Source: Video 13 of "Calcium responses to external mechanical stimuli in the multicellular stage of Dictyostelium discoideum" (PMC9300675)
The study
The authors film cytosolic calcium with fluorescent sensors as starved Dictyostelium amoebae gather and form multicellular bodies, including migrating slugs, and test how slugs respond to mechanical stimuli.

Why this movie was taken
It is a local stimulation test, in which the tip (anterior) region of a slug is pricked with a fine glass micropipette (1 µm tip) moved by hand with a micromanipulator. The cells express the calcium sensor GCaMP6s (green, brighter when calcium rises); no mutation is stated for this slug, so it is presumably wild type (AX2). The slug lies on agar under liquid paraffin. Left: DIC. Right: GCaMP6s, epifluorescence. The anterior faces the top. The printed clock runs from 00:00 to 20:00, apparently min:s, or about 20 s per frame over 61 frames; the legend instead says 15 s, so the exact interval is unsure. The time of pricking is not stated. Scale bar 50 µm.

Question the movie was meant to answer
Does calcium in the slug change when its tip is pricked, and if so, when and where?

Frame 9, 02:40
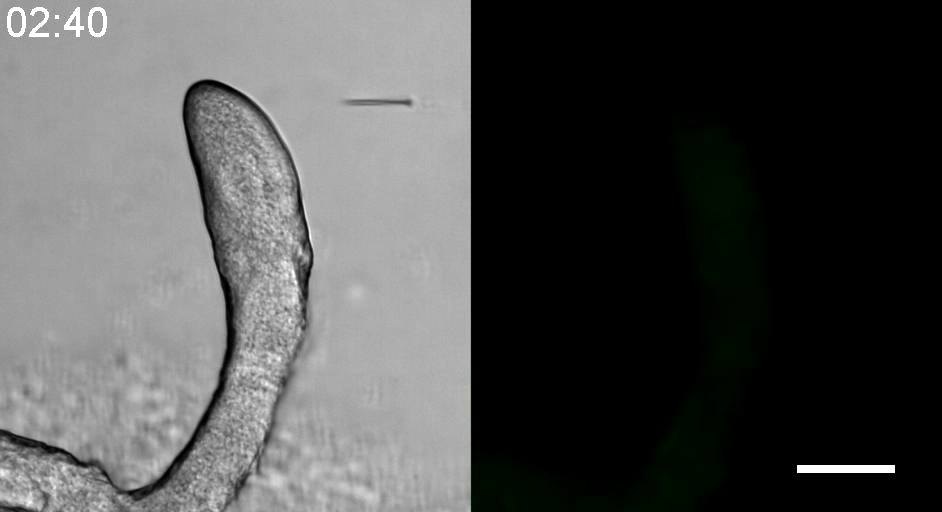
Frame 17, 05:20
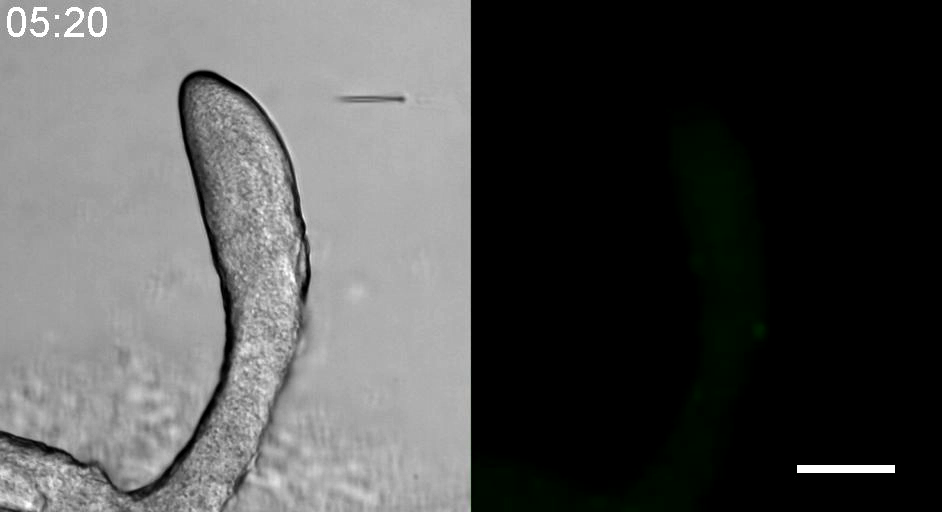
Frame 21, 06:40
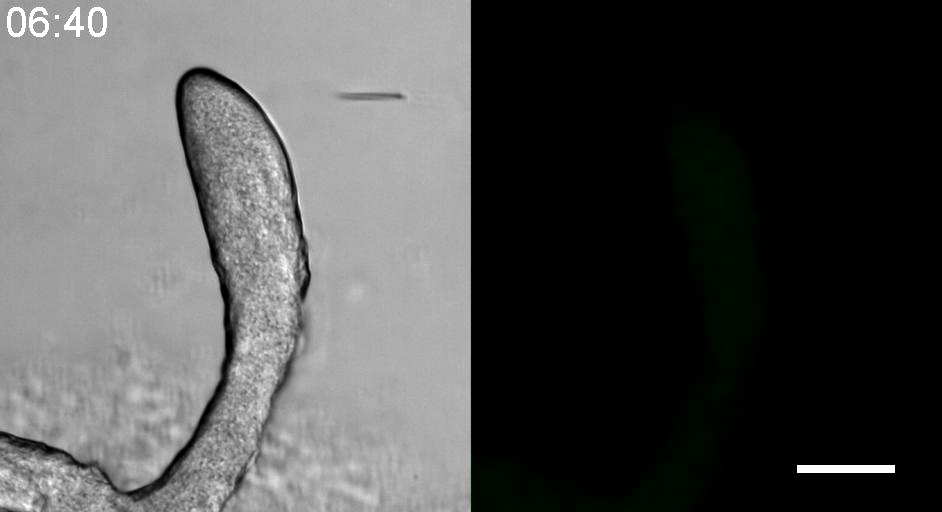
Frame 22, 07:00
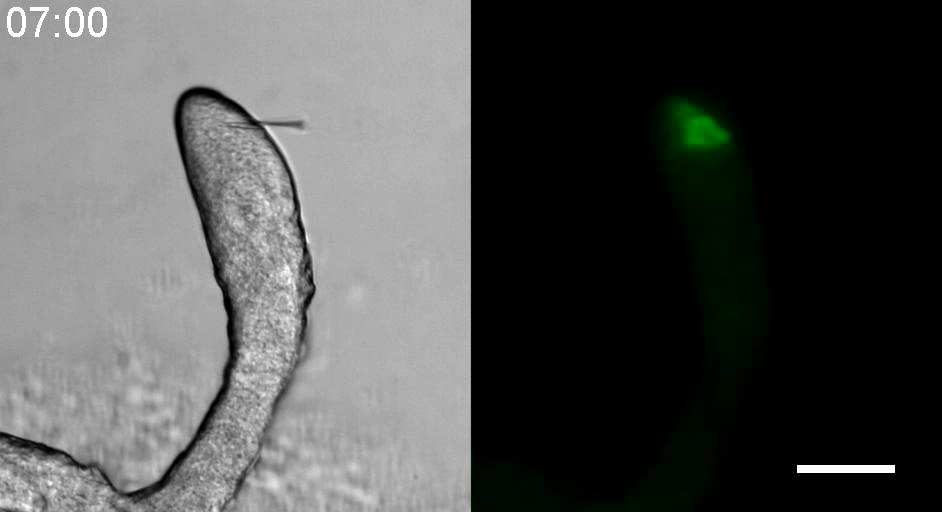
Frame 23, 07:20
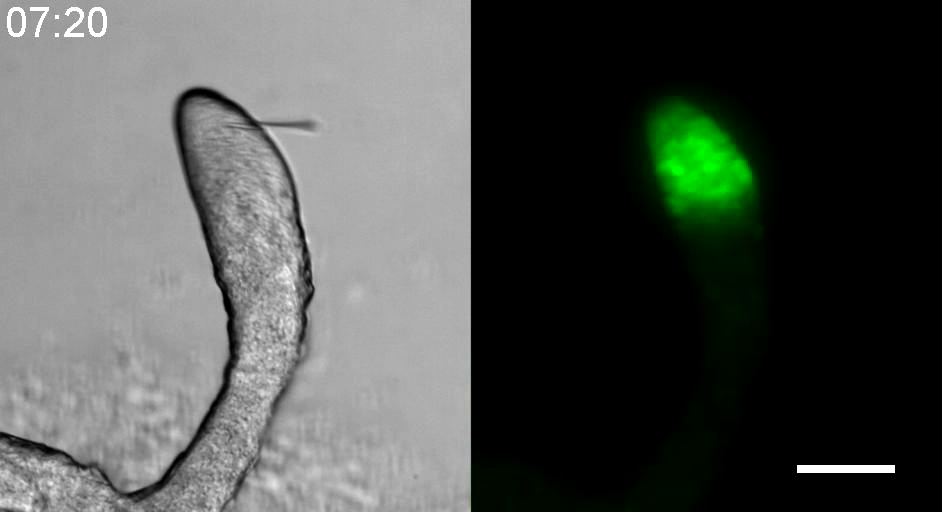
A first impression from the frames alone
Cells that flickered before the prick may be the ones that ran ahead of the wave and cleared last. Seen: a GCaMP6s spot flashes on the far flank at 00:20 and a fainter one rises nearer the tip at about 05:00. After the prick, a streak on this flank leads the front at 07:40. A bright cell stands at its end at 08:00 and 08:20, and two far-flank spots are still visible at 09:00. Inference: I carried the early spots forward at the tissue speed in the notes (about 1.6 µm/min) and then back by the measured push of about 6 µm. The 05:00 site lands within a few micrometres of the 08:00 leading cell, and the 00:20 site lands near the rearmost 09:00 spot. The slug may therefore contain a few persistently excitable cells that also respond early to a relayed signal. This would explain the uneven front without a special route. Chance overlap is possible because both sets lie on one narrow edge and cells may slide past each other.

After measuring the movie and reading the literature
Cells that flicker early do not lead wave
In one pricked slime mould slug, three edge cells flickered with calcium beforehand and bright spots later appeared close to the same places, but only one of the three places lit up somewhat early and only one other stayed bright late, so early flicker did not mark out leading cells.

Two needed tests cannot be run here: showing that an early and a late spot are the same cell (no second label), and repeating the comparison across slugs. The timing test could be run and went against the claim.

Before the prick, a few cells on the slug's surface flashed. The two far-flank flashes the reader saw are real: one at frame 2 and a slower one at frames 15-18. A longer-lasting one on the pipette-side flank, frames 13-20, was missed. After the prick, the bright cell at the far-flank edge of the front and the late spots are real, but they belong to a set of at least 10 uneven spots, 6 of which had no detectable flash before.

Do the early flashes sit where late bright cells appear? Carried forward with optical flow on DIC, 3 of 3 clear flashes land within 4 µm of a later spot. Taken at face value this has a chance of 2-5%, which favours the reader. But the flow missed about 4 µm of the motion of the one cell that can be followed in fluorescence, and with that tolerance two random far-flank sites match 9% of the time.

The claim that matters is that such cells respond early and clear late. Of 3 sites, 1 is early for its level (the pipette-side one, by about half a frame, 19th percentile), 1 clears late (the frame-2 site, which also rises late), and none does both. The frame-15 site rises with its level and, normalised, falls earlier; it looks ahead because it is brighter. By an absolute threshold it is about 0.3 frame early. Among 5 comparison sites 1 is early and 3 clear late, so late clearing needs no prior flicker. One of those five, (240,292), is close enough to the frame-2 flash to be ambiguous. Over 158 grid points flicker predicts neither onset (rho 0.05) nor clearing (rho -0.11). An added quarter-frame lead is detected, but only when given to all nine high-flicker points, which come from three sites and omit the frame-15 one; the clearing test has no such control. A small effect in a single cell is not excluded.

In Video 14 single cells also flash before the prick, without visible early response in the frames viewed. Videos 10 and 12 do not resolve it.

The paper shows the burst and its spread and plots one box near the tip; single cells are not analysed. The likely account is sporadic flashing at rest plus uneven response size. Early-responding cells as described in islets are not supported in this slug; the cause of the flashes is untested.

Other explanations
1. Persistently excitable cells that respond EARLY to the relayed signal and clear late (the reader's idea): about 8%. For: site overlap 3 of 3; C about half a frame early; A clears late. Against: no site does both (0 of 3); D has no lead; A rises late; grid correlations null; the clearest leader (286,292) had no prior flash above noise (max LoG 2.6).
2. Same cells flash again but not early (repeat flashing; A perhaps a separate late flash): about 12%. For: A's site reads 26, 17, 24, 20 at f25-28 while its ring falls from 20 to 9. Against: A is linked over 19 frames before the prick with about 5 µm tracking error; one case.
3. Brighter sensor expression in a few cells: can hold within the best explanation. For: D is bright in both events with normal timing; the sensor is on a G418-selected plasmid. Against: D does not stand above background at rest (7.7 vs 8 at f21), though GCaMP is dim at rest; no expression reference.
4. Compression noise: rejected for A, C (LoG 9) and unlikely for D (LoG about 3.7-4 but seen over 4 frames) against about 2.5 block noise; possible for B.
5. Saturation or splicing: no repeated frames; anterior values near 250 at f24 may be clipped, but the three flicker sites stay below 150.

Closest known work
PMC9300675 (opened): same movie; tip prick evokes a burst that spreads backward, irregular spontaneous bursts, uneven cells visible in figures. Differs: no single-cell analysis. PMC13124488 (opened, passages): in pancreatic islets a minority of 'first-responder' beta cells light up first after glucose; the same kind of idea in another tissue, not shown here. PMC6478855 (abstract only): cAMP waves in Dictyostelium slugs start at the tip and move back; different signal. PMC5317010 (abstract only): local spikes and tissue-wide calcium waves coexist in fly imaginal discs. Five searches found no Dictyostelium paper linking prior flicker to wave timing. Left as new: nothing established; only an untested site overlap in one slug.

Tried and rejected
Reader's single tissue speed of 1.6 µm/min: C moves 15 px in 7 frames (3.3 µm/min by the clock), so one speed does not fit; replaced by DIC flow. Block matching on the outline slides along the dark edge (A ends at y 309, or 290 started inward), so it bounds error only. A first panel registration was 17 px wrong and was corrected. Flicker-amplitude correlation (rho 0.26, f1-20) vanishes with f10-20 (0.03) and is not relied on. Absolute threshold makes D about 0.3 frame early, which its larger amplitude can explain. Not run: a positive control for the clearing test, an onset positive control that includes D or shifts one site only, flow tracking in Video 14, and any test of cell identity (no second label).

